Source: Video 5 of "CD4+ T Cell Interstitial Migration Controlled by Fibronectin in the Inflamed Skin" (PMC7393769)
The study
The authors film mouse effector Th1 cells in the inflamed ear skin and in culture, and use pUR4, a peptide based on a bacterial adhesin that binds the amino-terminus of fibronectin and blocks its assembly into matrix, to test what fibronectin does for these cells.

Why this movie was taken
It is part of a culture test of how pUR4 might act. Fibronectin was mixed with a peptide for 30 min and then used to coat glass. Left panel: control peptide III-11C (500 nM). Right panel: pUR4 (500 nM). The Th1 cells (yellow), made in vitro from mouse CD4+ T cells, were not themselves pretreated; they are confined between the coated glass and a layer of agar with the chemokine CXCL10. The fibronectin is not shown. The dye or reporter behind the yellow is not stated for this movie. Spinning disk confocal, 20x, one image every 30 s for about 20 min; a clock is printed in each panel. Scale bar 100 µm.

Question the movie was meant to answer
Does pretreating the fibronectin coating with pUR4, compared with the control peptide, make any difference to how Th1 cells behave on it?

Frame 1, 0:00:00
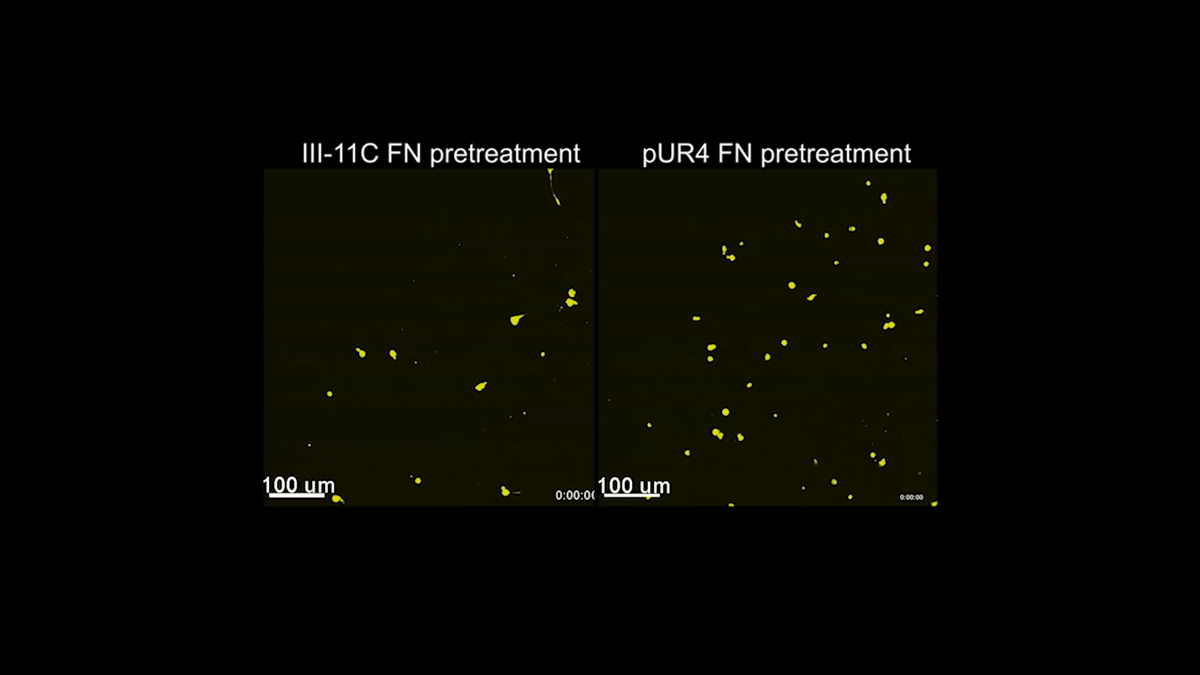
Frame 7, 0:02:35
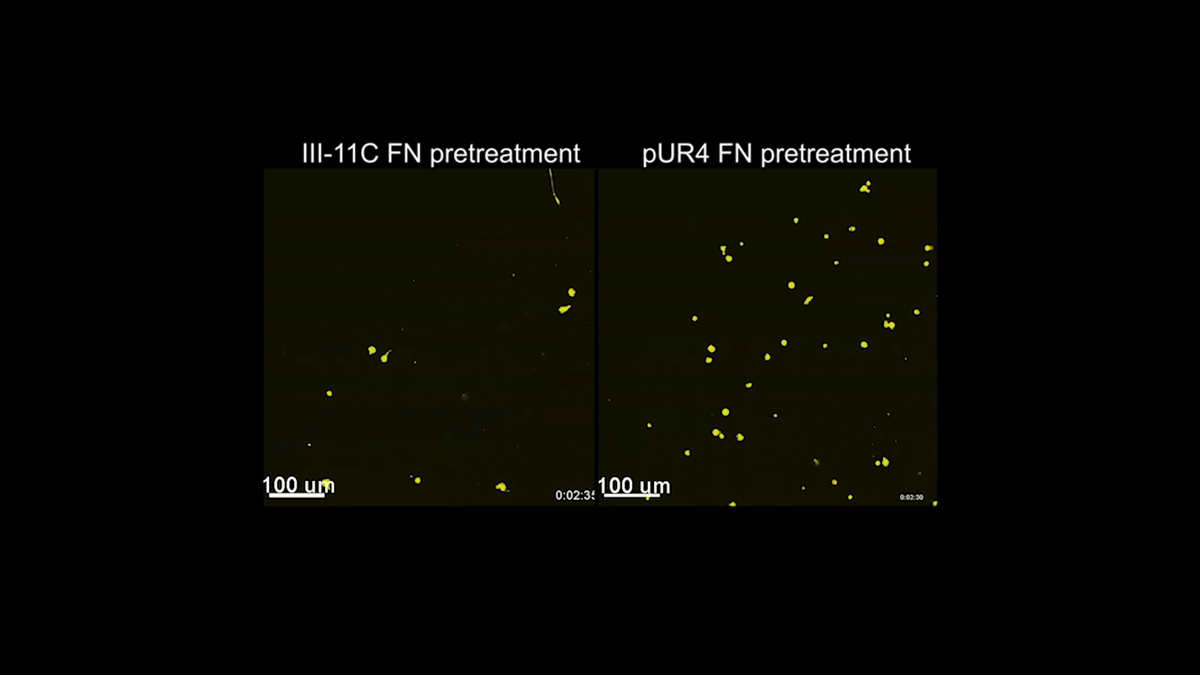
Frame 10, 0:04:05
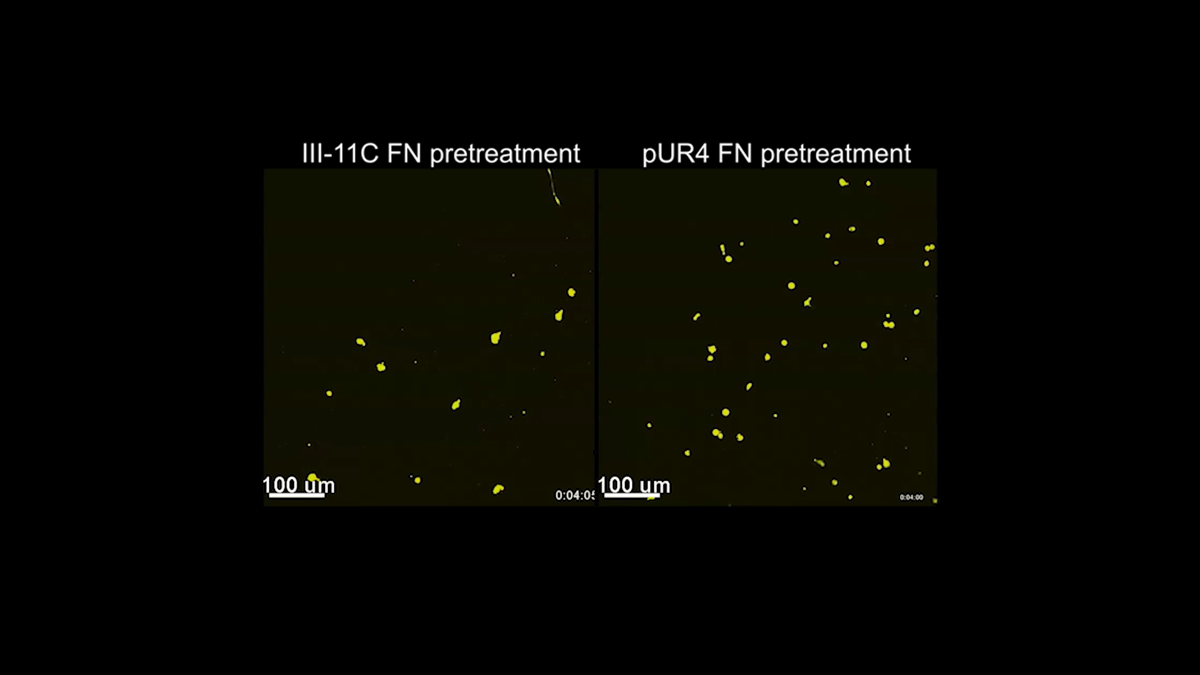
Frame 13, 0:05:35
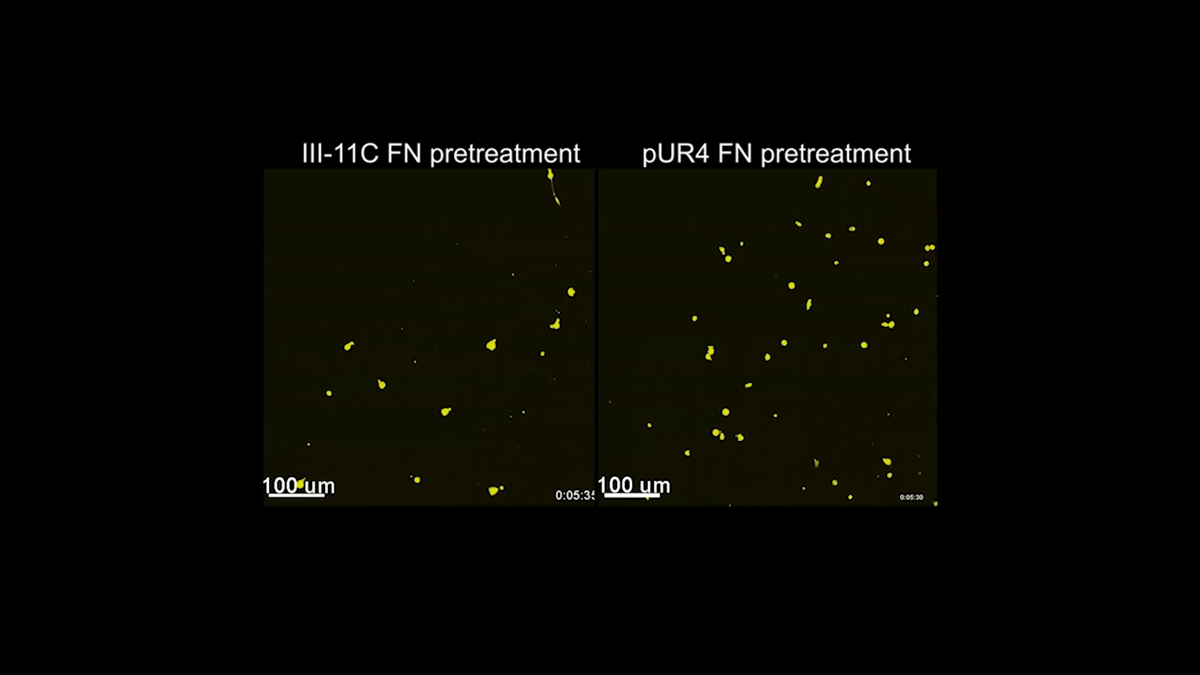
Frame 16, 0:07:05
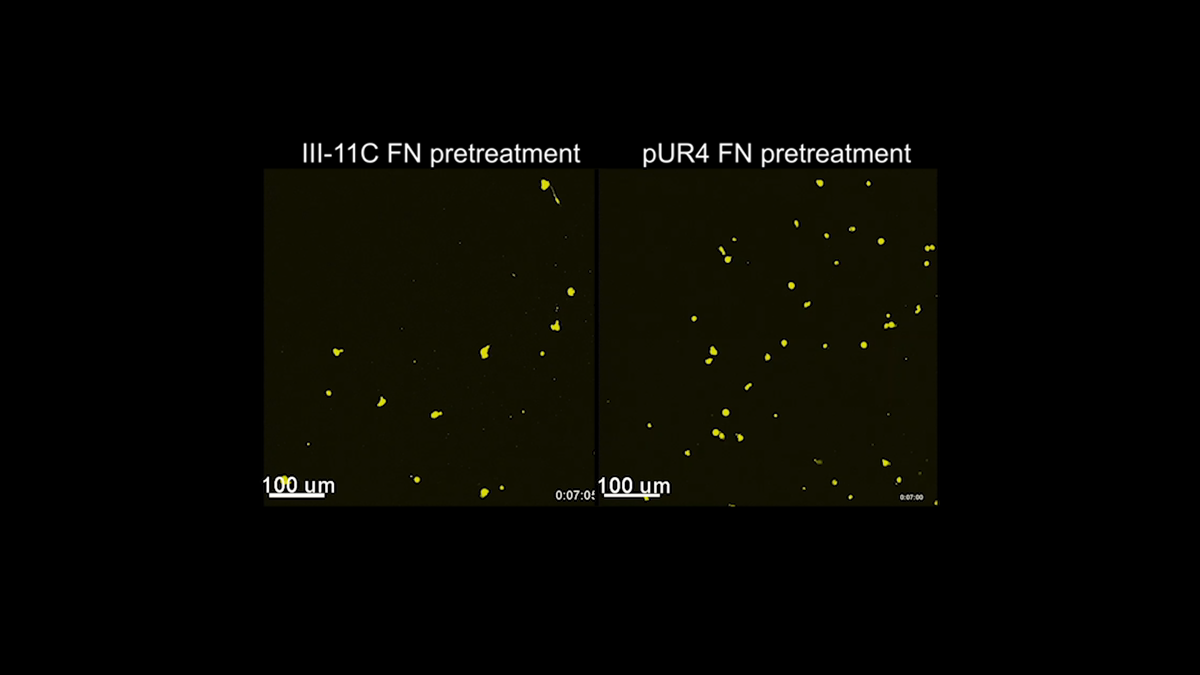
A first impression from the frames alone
Pretreating only the fibronectin with pUR4 is associated with a near loss of Th1 travel. Seen: seven free control crawlers moved roughly 130 to 290 µm, while only two of about 30 to 35 pUR4-side cells moved more than about 30 µm. The cells were not pretreated. Established: pUR4 binds the amino-terminus, away from the RGD site, and is known for blocking matrix assembly. Inference: an effect on an already adsorbed coating within minutes would point to changed fibronectin conformation, orientation or amount, rather than to blocked assembly. Different density, cell health or chemokine in one field each could explain it too.

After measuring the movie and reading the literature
T cells stall on peptide-treated fibronectin
In this movie 7 of 12 T-cell objects present at the start crawl far on control fibronectin but only 3 of 32 do on fibronectin pre-mixed with the peptide pUR4, which is the result the authors themselves measured and published.

The first reader saw that Th1 cells travel on control fibronectin but hardly at all on fibronectin pre-mixed with pUR4. The pixels agree. Of objects present in the first frame, 7 of 12 on the control coating went more than 30 µm, against 3 of 32 on the pUR4 coating, and the contrast holds at four segmentation thresholds. The three repeated frames occur in both panels, and drift is at most about 14 µm. This is one field per arm.

The stalled cells are of two sorts. By a simple path-speed cut-off, 16 of 32 pUR4 objects are nearly inert and 16 are active. Of the active ones 3 travel beyond 30 µm, against 7 of 8 in the control. Inert cells therefore do not explain the whole loss, though they enlarge it, and no viability mark was used. Stricter cut-offs leave up to a third of the active pUR4 objects travelling, so the loss is strong but not total. Of the two long travellers, one crawls until about frame 15 and then pivots in place; the other stays round and may be carried.

When the cells rather than the fibronectin were pretreated, 19 of 31 and 12 of 19 objects travelled, which also argues against crowding. In the skin movies, cell signal stays in place longer near pUR4 than far from it, a difference almost absent with the control peptide. Lost matrix could explain that, so it is no replicate of the coating test.

The reader inferred changed conformation, orientation or amount. Amount is made unlikely by equal fibronectin on glass. Conformation is plausible: related bacterial adhesins raise the affinity of soluble fibronectin for α5β1 integrin, and this peptide is proposed to hold fibronectin extended. Whether this holds for adsorbed fibronectin, and whether cells are held too tightly or too weakly, is untested. Active pUR4 cells have smaller footprints, which sits awkwardly with strong spreading, but the Video 4 panels differ in the same way, so footprint settles nothing.

All of this is the paper's own result. It plots speed and displacement in Figure 4C and D, outlines wriggling cells in 4E, and shows tracks in Figure S3 that look like these very fields flipped. Its text calls the cells tethered and proposes a conformational change that increases integrin binding. The finding is real, intended and published. What stays open is whether adhesion rises or falls.

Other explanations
1. Too little usable adhesion (masked sites, slipping), about 0.3: for, wriggling without progress and small footprints (101 vs 207 µm²); against, equal total FN and cells staying in place. Polyclonal staining does not test integrin-site access; footprint also differs in Video 4.
2. Poorer cell health in this pUR4 field as the main cause, about 0.12, and likely a part of the size of the effect: for, 16/32 near-inert objects and one cell that fragments; against, contrast persists among active objects (3/16 vs 7/8) and in the paper's pooled data. Viability untested.
3. Density, chemokine or agar confinement differing in one field, about 0.1: density does differ (12 vs 32 objects), but Video 4 crawls at 31 and 19 objects, so density alone does not stop cells. Chemokine and confinement untested.
4. Free or carried-over pUR4 acting on the cells, about 0.05: cell pretreatment had no effect, though those cells were washed.
5. Drift, repeats or threshold artefact, <0.02: repeats are common to both panels, drift 0-14 µm, same result at four thresholds.

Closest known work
Nearest: PMC7393769 (source; text passages and Figs 2, 3, 4, S2, S3 opened): same movie, effect and proposed mechanism; nothing material is left as new. PMC4951027 (passages opened): FnBPA and BBK32 raise FN/α5β1 binding by SPR, and it reviews SfbI/F1 expanding FN and exposing the mAbIII-10 epitope in the RGD module; soluble FN, no T cells or migration in the passages read. PMC4412574 (passages opened): FUD proposed to trap extended FN; binding to adsorbed FN mentioned; no migration in the passages read. PMC6521375 (passages opened): pUR4 lowers FN deposition and β1 integrin activation in endothelium; different setting, opposite direction for integrin. PMC6200241: abstract only, not opened.

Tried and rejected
Footprint as a test of adhesion: differs in Video 5 (207 vs 101 µm²) but also in Video 4 (218 vs 132 µm²), so not decisive. Faint moving dots as unlabelled cells crawling on the pUR4 coating: trails visible, but only one was linked, about 17 µm/min, and none in control, so flow cannot be told from carriage; not claimed. First linker failed. Crowding as the cause: not supported by Video 4. The first count of 15 and 34 included late or re-labelled tracks, so it was replaced by 12 and 32 objects present at frame 1.

